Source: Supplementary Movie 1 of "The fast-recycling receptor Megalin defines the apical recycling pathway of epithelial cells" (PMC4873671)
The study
The authors follow the receptor Megalin in MDCK (dog kidney epithelial) cells with live imaging and mathematical modelling, to find which endosomes it passes through after leaving the cell surface.

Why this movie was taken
It is one of a set of two-colour 2D spinning-disc confocal movies, each pairing Megalin with a different endosome marker. A subconfluent MDCK cell was transiently co-transfected with mMeg-HA (a shortened Megalin with an HA tag on its luminal side and the full cytoplasmic tail) and Rab4-GFP, used as a marker of sorting endosomes. mMeg-HA at the surface was labelled at 4 °C with a far-red anti-HA antibody (647-MαHA), then the cell was shifted to 37 °C and filmed. Green should be Rab4-GFP and red the antibody-labelled mMeg-HA; yellow is overlap (colours inferred, not stated in the caption). Single panel; the printed clock runs from 00.00 to 43:04, read as min:s, about 1 min per frame. The scale bar length is not stated for the movie (10 µm in the related figure).

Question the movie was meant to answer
Does the surface-labelled receptor come to overlap with the Rab4-GFP compartment, and if so when and where?

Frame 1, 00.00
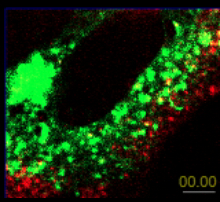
Megalin is an endocytic receptor of absorptive epithelia. In kidney it captures filtered proteins, enters through clathrin-coated pits, releases ligand in acidifying endosomes and returns to the surface for reuse. Here the mMeg-HA minireceptor keeps the cytoplasmic tail that carries the sorting signals, and antibody bound in the cold marks only molecules that were at the surface. Warming restarts endocytosis, so this cohort can be followed inward. Rab4 is a small GTPase on sorting endosomes that, in other work, controls rapid recycling from early endosomes (PMC10323252). Overlap with Rab4-GFP would place the receptor at that step, though not prove fusion or exit.

At the start, most labelled receptor within this optical section lies toward the cell margin, patchy and punctate, as expected of a cohort on or just beneath the membrane; receptor on the surface above or below the section would be missed. Rab4-GFP occupies the cytoplasm around the unlabelled nucleus as vesicles, a few curved, tubule-like elements, and a large juxtanuclear mass, probably clustered endosomes merged by saturation and perhaps exaggerated by overexpression. The two pools are largely separate, but a few Rab4 endosomes between nucleus and margin already coincide with receptor. Some uptake may have begun during warming, or surface receptor may overlie endosomes within the optical section; one frame cannot distinguish these.

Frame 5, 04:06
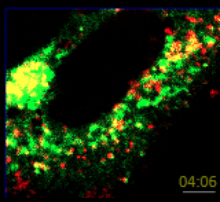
Megalin is being internalised quickly and is reaching Rab4 endosomes within minutes. The diffuse receptor at the cell margin thins while discrete receptor-bearing puncta appear deeper in the cytoplasm, as expected if clathrin-coated vesicles deliver the cohort to early endosomes that fuse and enlarge. By about 1 min, receptor overlaps many peripheral Rab4 endosomes and a few spots in the juxtanuclear mass; that overlap then spreads each minute until it covers much of the mass. Such rapid inward spread probably reflects dynein carrying endosomes along microtubules, although nearby surface could also feed the cluster, and saturated Rab4-GFP limits how exactly overlap can be judged.

Entry is uneven. Some receptor patches remain at the margin, many puncta carry little Rab4, including some beside the nucleus, and long Rab4 tubules that form by 2–3 min are mostly receptor-poor. The Rab4-poor puncta may be earlier endosomes or carriers that have already left the Rab4 compartment; these frames cannot tell which.

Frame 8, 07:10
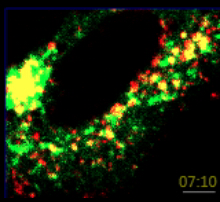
Receptor is now accumulating in Rab4 endosomes throughout the cytoplasm, probably because early carriers keep fusing with them and with one another. On the side of the nucleus away from the main cluster, mixed, loosely packed patches give way by about 7 min to compact, rounder endosomes rich in both labels. In the juxtanuclear mass the overlap becomes more solid at the core, leaving a receptor-poor Rab4 rim. The remaining receptor along the lower margin thins, so surface supply is probably dwindling, though a patch persists.

Many endosomes carry receptor and Rab4 side by side rather than fully merged. This fits endosomes divided into Rab domains, as known from other work, but movement between the two exposures or close contact of separate vesicles could look the same. Elongated Rab4 elements stay mostly receptor-poor. At about 6 min, receptor briefly lines up in strings and a curved thread, either carriers on microtubules or a tubule; these are gone a minute later. Receptor-rich, Rab4-poor puncta persist beside the nucleus, and their identity remains open.

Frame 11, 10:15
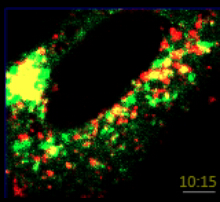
Receptor and Rab4 are still meeting, but outside the main cluster their balance is shifting: several endosomes now carry more receptor relative to Rab4. Beside the nucleus, on the side away from the cluster, the compact mixed endosomes of 07:10 regroup into larger patches with receptor-rich edges, and by 10:15 sizeable receptor bodies with almost no Rab4 lie near the nuclear edge. Fusion of the earlier Rab4-poor puncta, arrival of new carriers, or loss of Rab4 from maturing endosomes could each produce this. Bright Rab4 elements close by argue against simple GFP bleaching, but one-minute sampling prevents tracing any body's origin.

The elongated Rab4 element nearer the margin breaks into curved segments from 09:13, with receptor lying alongside, consistent with tubule remodelling or tethered endosomes. The juxtanuclear mass keeps its solid overlap, so any separation there is hidden. One marginal receptor patch hardly changes, suggesting slowly internalised receptor or stuck antibody.

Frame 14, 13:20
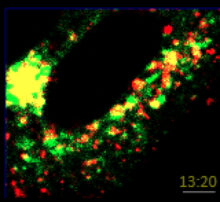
Receptor-bearing endosomes are still exchanging partners with Rab4 endosomes, so the receptor-heavy balance noted at 10:15 was not a one-way loss of Rab4. Beside the nucleus, on the side away from the main cluster, receptor and Rab4 patches rearrange at 11:16, gather into one large mixed patch by 12:18, then resolve into a compact body rich in both, with a receptor-richer extension by 13:20. Fusion and fission could do this, but so could clustering below the resolution limit.

Nearer the margin, the curved Rab4 segments draw together into a bar, then a rounder body with receptor at one side. By 13:20 a double-labelled lobe abuts a Rab4-only lobe. This persistent asymmetry favours separate membrane domains or tethered endosomes over exposure lag alone.

One Rab4-poor receptor body near the nuclear edge becomes rounder, perhaps by maturing, yet stays Rab4-poor. Overlap fills more of the juxtanuclear mass, though saturation limits that reading; the stubborn marginal patch remains.

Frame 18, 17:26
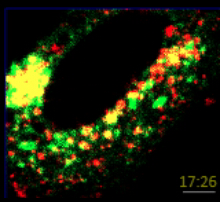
Receptor and Rab4 are now separating on at least one endosome while mixing continues elsewhere. The two-lobed body toward the margin still contains receptor at 14:21, when it stretches toward a neighbouring mixed strand. By 15:23 it is an elongated, mostly receptor-poor Rab4 element with mixed bodies nearby, and by 17:26 a compact Rab4 body with only a trace of receptor at its edge. Rab4 stays bright, so receptor probably left by fission or in carriers; alternatively, a tethered endosome detached, or a different Rab4 body took its place.

Along the nuclear edge, mixed patches align into a strand by 14:21, then gather around a double-labelled core bordered by receptor-rich bodies. Lower along that edge, a mixed body again abuts a Rab4-only lobe, supporting recurring docking or domain separation. The juxtanuclear mass retains extensive overlap, and the Rab4-poor body near the nucleus persists. Together this suggests continued exchange rather than synchronous passage through Rab4 endosomes, but exit to the surface cannot be seen here.

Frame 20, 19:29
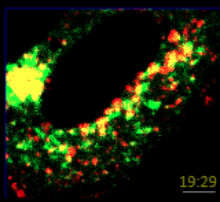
Receptor-bearing endosomes are clustering along the nuclear envelope while still exchanging or docking with Rab4 membranes. On the side away from the main mass, the separate mixed bodies close up by 19:29 into an almost continuous chain against the nucleus. Minus-end-directed transport along microtubules could do this, though sideways crowding would look similar. Within the chain, double-labelled bodies still abut Rab4-only lobes.

The receptor body by the nuclear edge that had stayed Rab4-poor now shows Rab4 along one side. It may be recruiting Rab4 or fusing with a Rab4 endosome, or a neighbour may simply overlap it; this weakens the idea that it had left the pathway for good. By contrast, the compact Rab4 body toward the margin remains bright and nearly receptor-free, so its separation has lasted at least two minutes.

In the juxtanuclear mass, overlap draws into a more compact core with a wider receptor-poor Rab4 fringe, suggesting that receptor is concentrated centrally, subject to saturation. The marginal patch persists.

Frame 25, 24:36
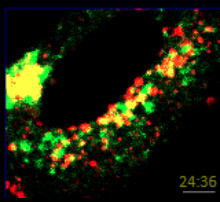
Receptor and Rab4 endosomes have settled into a dynamic balance: individual contacts keep changing, yet neither full mixing nor net clearance wins. The perinuclear chain holds through 23:35, then by 24:36 is largely two clusters joined by sparse small bodies, so its near-continuity at 19:29 was probably crowding of separate endosomes rather than one fused compartment.

Along the middle of the chain, receptor-rich puncta gather on its nuclear side at 22:33, form an elongated Rab4-poor body by 23:35, and give way to a rounder one by 24:36. Fusion and rounding, or receptor sorting away from Rab4 membrane, could produce this; different bodies passing through could too. The compact Rab4 body nearby stays receptor-poor beside double-labelled endosomes, so proximity alone does not load it.

The receptor body at the far nuclear edge cannot be followed continuously, and a Rab4-poor body is there at 24:36, so the Rab4 gain suggested at 19:29 was not clearly lasting. The juxtanuclear overlap and marginal patch persist.

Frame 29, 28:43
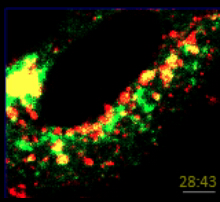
Receptor and Rab4 membranes are now most clearly sorted into neighbouring layers along the nucleus, though mixing continues nearby. The lower perinuclear cluster loosens by 25:38, a compact double-labelled body sits further up the chain at 26:40, and by 28:43 a receptor-rich row hugs the nucleus with an elongated Rab4-rich band on its cytoplasmic side. This sharpens a bias present in most frames since about 6 min, with receptor-only membrane nearer the nucleus than Rab4-only membrane. The offset suggests separate membrane domains or docked endosomes, and a simple exposure lag would not readily explain it. Two receptor-poor Rab4 bodies near the chain link into a curved element from 27:41, probably by tethering or fusion, and stay receptor-poor.

Elsewhere overlap is gained: further up the chain, a receptor-rich strand gives way to a compact mixed body, and below the nucleus a loose mixed column resolves into two double-labelled bodies. Both changes fit fusion or clustering.

Receptor-rich bodies also gather beside the juxtanuclear mass from 26:40. They could be arriving at it, leaving it or moving into focus, and its extensive overlap shows no clear loss. The marginal patch persists.

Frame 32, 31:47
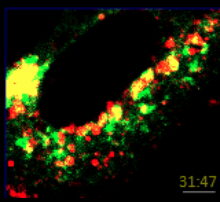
Receptor and Rab4 membranes are mixing more along the nucleus, while the receptor keeps its bias toward the nuclear side. The double-labelled share of the labelled chain rises from about 0.4 at 28:43 to 0.7 at 31:47. In the lower chain, the Rab4-rich band gives way to a mixed strand by 30:46, then to a compact double-labelled body with receptor on its nuclear side and a Rab4-only lobe still close by. Further up, the curved Rab4 element breaks up from 29:44. By 31:47 an elongated mixed body lies along the nucleus with Rab4 on its cytoplasmic flank, and a smaller mixed body with a Rab4 lobe sits nearby. Some of the receptor-poor Rab4 membrane has probably docked or fused with receptor endosomes, though neighbours may simply have replaced it. The individual bodies are therefore transient, but the side-by-side ordering outlasts them.

Separation continues too: higher in the chain, mixed bodies rearrange into a round double-labelled body against a receptor-richer one, and the mixed column below the nucleus breaks into smaller receptor-rich bodies and Rab4 patches, consistent with fission or undocking. The juxtanuclear overlap and marginal patch persist.

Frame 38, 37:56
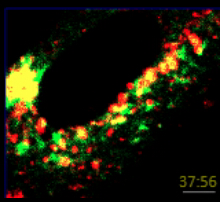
Receptor cargo is still moving and redistributing among Rab4 endosomes half an hour after uptake began. Over the far side of the nucleus, a receptor body stays nearly still until 33:50, then appears in steps closer to the juxtanuclear mass by 35:53. A bright body lingers there at 36:55, but only fainter puncta remain by 37:56, so it may have moved on or left focus. This stop-and-go pattern fits motor-driven travel along microtubules, although different bodies could be passing through at one-minute sampling.

Further up the chain, mixed and receptor-rich bodies close into a nearly unbroken strand by 36:55. Along the lower nuclear edge, a mostly Rab4-poor receptor row thins by 37:56, leaving a compact body with strong Rab4 at its centre. Fusion or Rab4 recruitment could produce this; its receptor rim may partly reflect broader far-red blur. Nearby, a mixed cluster resolves into two elongated double-labelled bodies by 37:56, consistent with fission or separation of crowded endosomes.

Below the nucleus, a double-labelled body keeps a neighbouring Rab4-rich, receptor-poor patch from 35:53 onward, so this pairing can outlast a chance encounter. The juxtanuclear overlap and marginal patch persist, with no sign of wholesale clearance.

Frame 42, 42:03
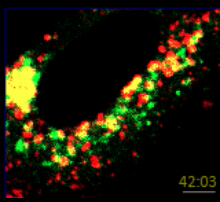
Receptor-bearing and Rab4 endosomes are still regrouping after about 40 minutes, with neither full mixing nor clearance. Along the nucleus the chain stays almost continuous through 40:00. Its middle then loosens into a ring-like group of mixed patches at 41:01, and by 42:03 it resolves into an elongated double-labelled body against the nucleus and separate mixed bodies on its cytoplasmic side. Undocking or fission, followed by sliding along microtubules, would explain this. Higher up, mixed bodies pack into a receptor-rich cluster while Rab4-rich, receptor-poor elements stay alongside.

On the far side of the nucleus, receptor bodies again appear close to the juxtanuclear mass. By 42:03 one lies at its edge beside a little Rab4, consistent with delivery there, though the same body cannot be traced with certainty.

The mass keeps its extensive overlap. Lasting overlap fits repeated re-entry of recycled receptor, but also retention; bivalent antibody could promote retention by crosslinking receptors.

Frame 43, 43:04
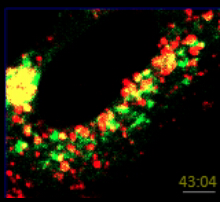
Receptor and Rab4 endosomes are still trading contacts as the movie ends. The elongated double-labelled body against the nucleus at 42:03 gives way within a minute to a looser group: receptor-rich lobes on the nuclear side, a mixed bridge toward neighbouring bodies, and Rab4 on the cytoplasmic flank. That body was therefore probably several tightly packed endosomes, or one that then divided. Higher up, the loose cluster draws into a large mixed body with receptor-rich edges, consistent with fusion or tight docking, while Rab4-rich, receptor-poor elements stay beside it. Scattered Rab4 patches on the cytoplasmic side of the chain gather into an elongated element that remains receptor-poor.

The juxtanuclear mass keeps its overlap. Across the movie, receptor meets Rab4 within minutes, first in peripheral endosomes and then around the nucleus, and the overlap lasts to 43 min but stays partial. This fits continuing passage or re-entry through a Rab4 sorting compartment, or retention there; this movie alone cannot separate them.

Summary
Megalin is an endocytic receptor that enters cells, passes through endosomes and is reused at the surface. Rab4 is a GTPase that marks sorting endosomes. At 00.00 the antibody-labelled receptor in this section lies mostly at the cell margin, while Rab4-GFP fills cytoplasmic vesicles and a juxtanuclear mass, with only scattered overlap. After warming, internalised receptor reaches many peripheral Rab4 endosomes by about 1 min and covers about half of the visible mass by 04:06, probably through endosome fusion and inward transport. Total receptor signal in the section also rises, probably because receptor arrives from surface above or below. By 10:15 mixed endosomes line the nucleus, and some receptor bodies carry little Rab4. From 11 to 43 min the two populations keep regrouping: they form a nearly continuous perinuclear chain at 19:29, their clearest neighbouring layers around 28:43 and more mixed bodies at 31:47, with receptor still biased to the nuclear side. Some Rab4 elements are receptor-poor in every period. At 43:04 overlap persists in the mass and the chain but is incomplete. One-minute sampling shows rearrangement without proving individual fusion or fission events.

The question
Yes, surface-labelled receptor comes to overlap with Rab4-GFP, so the movie answers the question partly. Overlap is sparse at 00.00 and begins in peripheral endosomes by about 1 min. Receptor covers about 55% of the visible juxtanuclear mass at 04:06 and about 80% by 11–15 min. Outside the mass, the share of Rab4 area carrying receptor rises from 6% to about half by 12 min, then stays near that level to 43:04. Overlap moves inward: it eases in the periphery after about 7 min while still rising near the nucleus to at least 17 min. It exceeds what displaced images give by about 1.3 to 1.8 times, so crowding contributes much but not all of it. In companion movies of other cells, receptor covers half of the TfR-marked mass only by about 14 min and the larger Rab11 mass only by about 30 min, which fits earlier arrival at Rab4, although brightness and cells are not matched. Saturated Rab4-GFP exaggerates overlap in the mass, and an optical section cannot separate shared membrane from close contact. A transit time cannot be assigned, and passage cannot be told from re-entry or retention.

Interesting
1. Receptor gathers against the nucleus far more than Rab4 does. In the cytoplasm away from the mass, the share of receptor signal in the strip nearest the nucleus rises from about 4% at 00.00 to 33% at 10:15 and 50% at 31:47, whereas Rab4 goes only from about 21% to 30%. Receptor may be carried inward on microtubules through Rab4 endosomes that largely stay in place. The redistribution is clear, the cause a guess. The mass cannot show compaction, because it is saturated and is increasingly cut off by the field edge. Test: film receptor and Rab4 with a microtubule marker, with and without nocodazole or dynein inhibition.

2. Along the chain, receptor-only membrane lies on the nuclear side of Rab4-only membrane in most frames from about 6 min, most orderly around 28:43. This could reflect separate domains on one endosome, docked endosomes, or receptor endosomes moved further inward. The offset varies and nearly vanishes in some frames, so it is not fixed misregistration. Test: fast simultaneous two-colour super-resolution imaging, then correlative electron microscopy.

3. Receptor-rich, Rab4-poor bodies are prominent at 43:04. They could be recycling or late endosomes, or antibody-crosslinked receptor held back. However, Rab4-GFP outside the mass falls by about half and diffuse GFP fades more, probably by bleaching; when both channels are matched for area, overlap is similar at 07:10 and 43:04. A real late loss of Rab4 is therefore unproven. Test: monovalent Fab labelling, Rab11, Rab7 and LAMP1 markers, a bleaching control, and surface antibody stripping to measure recycling.

